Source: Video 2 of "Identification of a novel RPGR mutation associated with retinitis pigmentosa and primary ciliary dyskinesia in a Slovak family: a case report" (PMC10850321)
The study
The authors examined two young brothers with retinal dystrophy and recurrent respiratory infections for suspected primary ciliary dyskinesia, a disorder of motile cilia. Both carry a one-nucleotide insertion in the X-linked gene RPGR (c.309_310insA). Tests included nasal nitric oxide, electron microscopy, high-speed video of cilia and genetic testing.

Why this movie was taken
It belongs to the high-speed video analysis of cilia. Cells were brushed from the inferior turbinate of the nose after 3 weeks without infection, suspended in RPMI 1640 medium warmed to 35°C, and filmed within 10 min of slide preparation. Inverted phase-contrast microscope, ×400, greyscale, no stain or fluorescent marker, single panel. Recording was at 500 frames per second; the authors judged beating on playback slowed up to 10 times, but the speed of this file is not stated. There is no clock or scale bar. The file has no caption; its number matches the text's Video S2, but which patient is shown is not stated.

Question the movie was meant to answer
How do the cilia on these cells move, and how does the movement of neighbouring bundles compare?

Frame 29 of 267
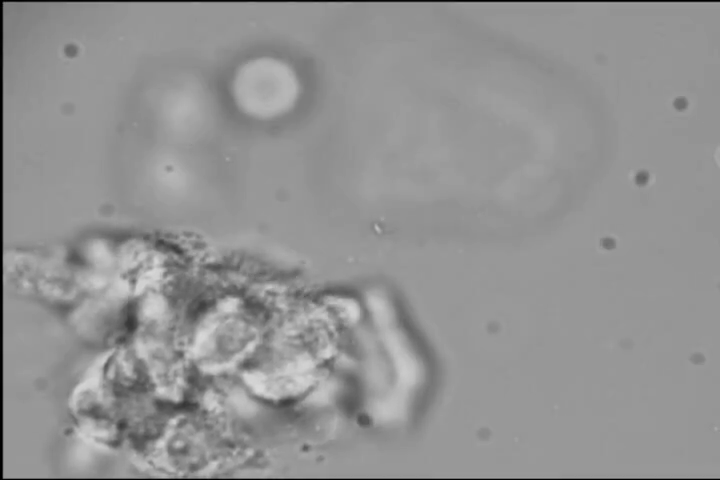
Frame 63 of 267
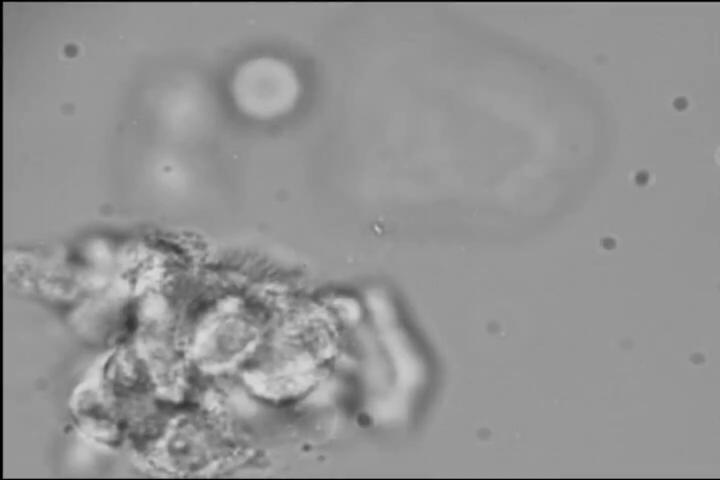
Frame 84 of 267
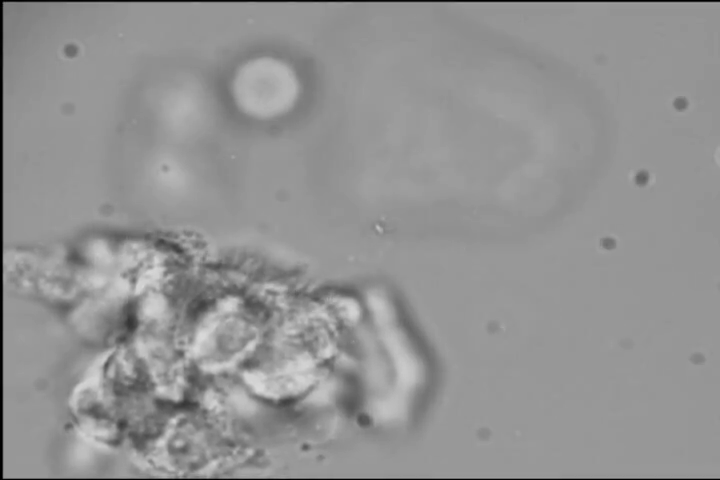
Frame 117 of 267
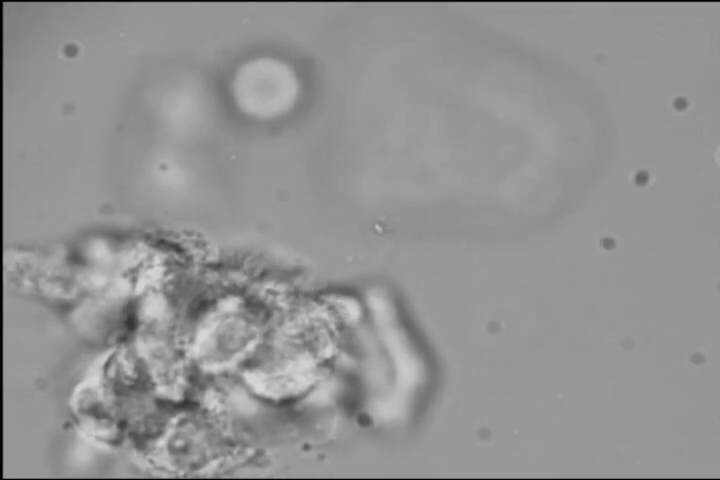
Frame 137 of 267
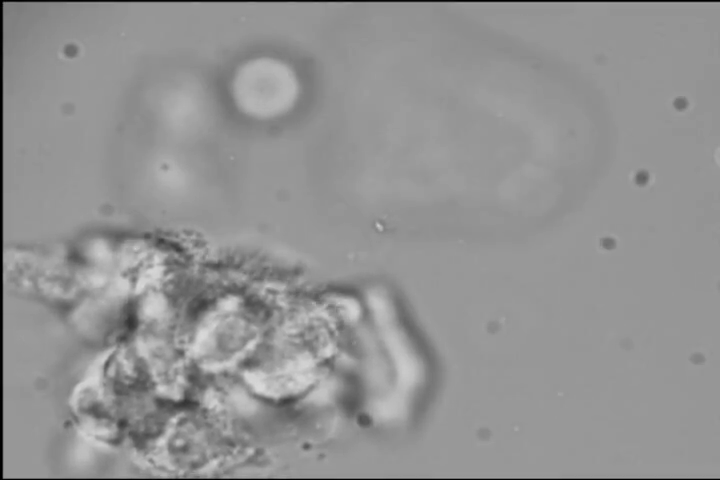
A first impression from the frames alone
Three neighbouring sets of cilia each keep a steady but different tempo. Seen in frames: the mid-edge tuft recurs about every 25 frames, the blunt-end bundle about every 20 for most of the film, and the slow cilia about every 50-53. The blunt-end bundle makes nine beats to the tuft's seven between about frames 27 and 208. These ratios do not depend on playback speed. Established knowledge: fluid coupling normally helps neighbouring airway cilia align their beats, and dynein activity sets the rhythm of each axoneme. Inference: the motors work in each set, while agreement between cells is poor, which would hinder transport. This could reflect the RPGR change through basal-body orientation or ciliary length, or brushing injury and differing focal depth. Males have one X, so ordinary X-inactivation mosaicism does not explain cell-to-cell differences.

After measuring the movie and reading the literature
Neighbouring airway cilia beat at different rates
On one clump of nasal cells from a family with an RPGR mutation, three stretches of cilia along one edge beat at clearly different rates and the end stretch mixes two or three; this agrees with the uncoordinated beating the authors reported, but healthy children also have cilia of different rates within a sample, so a link to the gene is untested.

What cannot be tested here comes first: one clump, unknown brother, no healthy or maternal movie, no clock. Any link to RPGR is therefore inference.

Airway cilia clear mucus only if neighbouring cells sweep together. The authors used this movie to show bundles that beat without coordination. The first reader claimed more: three neighbouring sets, each with its own steady tempo.

The three tempos are there. With the clump's rocking removed, all eight tiles of the slow end repeat every 53-58 frames, all three tuft tiles every 25-26, and all three tiles in the near part of the blunt end every 20.5-21.4. Over 227 frames the near-blunt part slips 1.88 beats against the tuft, so the two are not locked; the 9:7 count is about right for that part. The same pipeline returned one tempo when one was planted, no beat from a jittering static rim, and the right three when three were planted.

The claim of one steady tempo per set fails at the blunt end. Its outer three tiles carry 18 and 26-frame rhythms side by side, and the 26-frame spot runs almost in step with the distant tuft (drift 0.24 beat), so not every patch is different. The tuft is the best case for steadiness: nine intervals, variation 4%. The slow set shows only 4.35 cycles. The near-blunt part keeps 20-21 frame intervals after filtering, but its image repeats less and less well from beat to beat. The 18-frame part is least secure, because the clump rocks at 17.4 frames and the slow beat has a harmonic there.

Is this RPGR? Cultured cells from other RPGR patients mix slow and fast cilia and lose basal-foot polarity, which fits. But healthy children brushed at the same site also have different frequencies within each sample, and about a fifth of their edges have dyskinetic areas. That study compares edges rather than neighbours, so it weakens the RPGR reading without excluding it. The clump is ragged, and injury would do as well. The paper's other movie has one small beating spot and cannot replicate or control the finding. Mosaic X-inactivation does not apply to hemizygous boys.

The paper reports the incoordination but no tempo per bundle, and none of its three figures shows beating. What is left as new is a small measurement: neighbouring stretches of one fresh edge at different rates, in one clump. The deciding test is a frequency and phase map of matched edges from the boys, their mother and healthy controls, repeated after culture. I rate it real, modest and of a known kind.

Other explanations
(a) Ordinary within-sample variation plus brushing or inflammatory injury, about 55% as main cause. For: in 135 healthy children cilia beat at different frequencies within each sample, slowest edges 2.3-10.4 Hz across subjects, fastest 7.3-24.3 Hz, and about 20% of edges had dyskinetic areas; this clump is ragged. Against: it compares edges across a sample, not neighbours on one edge.
(b) Rocking or codec artefact, about 3% for the main three. For: the clump rocks at 17.4 frames (y) and 23.3 (x). Against: localised in raw and registered maps; jitter alone gives no beat; rocking accounts for 6-20% of tile variance and removing it leaves 19 of 21 peaks about where they were. At the centre of the mixed zone the tile peak moved from 18.3 to 19.5, so the 18-frame part is the least secure.
(c) Harmonics of one slow beat, about 5%. For: the slow set's own second and third harmonics are 26.6 and 17.5; 18-frame part stays within 0.34 cycle of 3x the slow phase, |R| 0.96, and the 26-frame spot |R| 0.85 to 2x; few cycles, so exact ratios cannot be excluded. Against: 20.5 fits no such ratio and the tuft centre has no 53-frame peak.
(d) Focal depth: changes contrast, not period; about 3%.
(e) X-inactivation mosaicism: does not apply to hemizygous boys (established knowledge).

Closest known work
Nearest: PMC13178666 (opened by passages). In cultured cells of RPGR patients, slow and fast cilia were mixed in two patients, features were heterogeneous among cells of the same patient, beating was uncoordinated and rotational polarity disrupted; pixel frequency maps shown. Left as new here: adjacent stretches on one freshly brushed edge in the c.309_310insA family, with tempo ratios and phase slip, n = 1 clump.
PMC7545929 (opened by passages): healthy children, same site; different frequencies within each sample. Differs: compared between edges.
PMC10968961 (opened by passages): RPGR missense family, near-normal CBF, disorganised beat; no tempo per bundle in the passages read.
PMC3562218 (opened by passages): quantitative PCD beat parameters; no tempo between bundles in the passages read.
PMC10394421, PMC11444503 (search result only): beat mapping; metachrony and transport.

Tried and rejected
Codec and jitter artefact: tested by simulation and regression. 2:3 lock of the 18-frame part to the tuft: slips 1.73 cycles. 2:1 lock of tuft to slow set: drift 0.39 cycles, |R| 0.64, not convincing. 26-frame spot against tuft: drift only 0.24 cycles, |R| 0.93, so these two separated stretches may share a rate; this counts against 'every bundle has its own tempo'. My first draft said the near-blunt part loses rhythm within a few beats; interval timing shows 19.6-21.5 frames, so the falling self-similarity may reflect changing waveform or mixing rather than timing, and I withdraw that statement. Video1 as replicate: unusable. One frequency map ran out of memory and was rerun at half size.

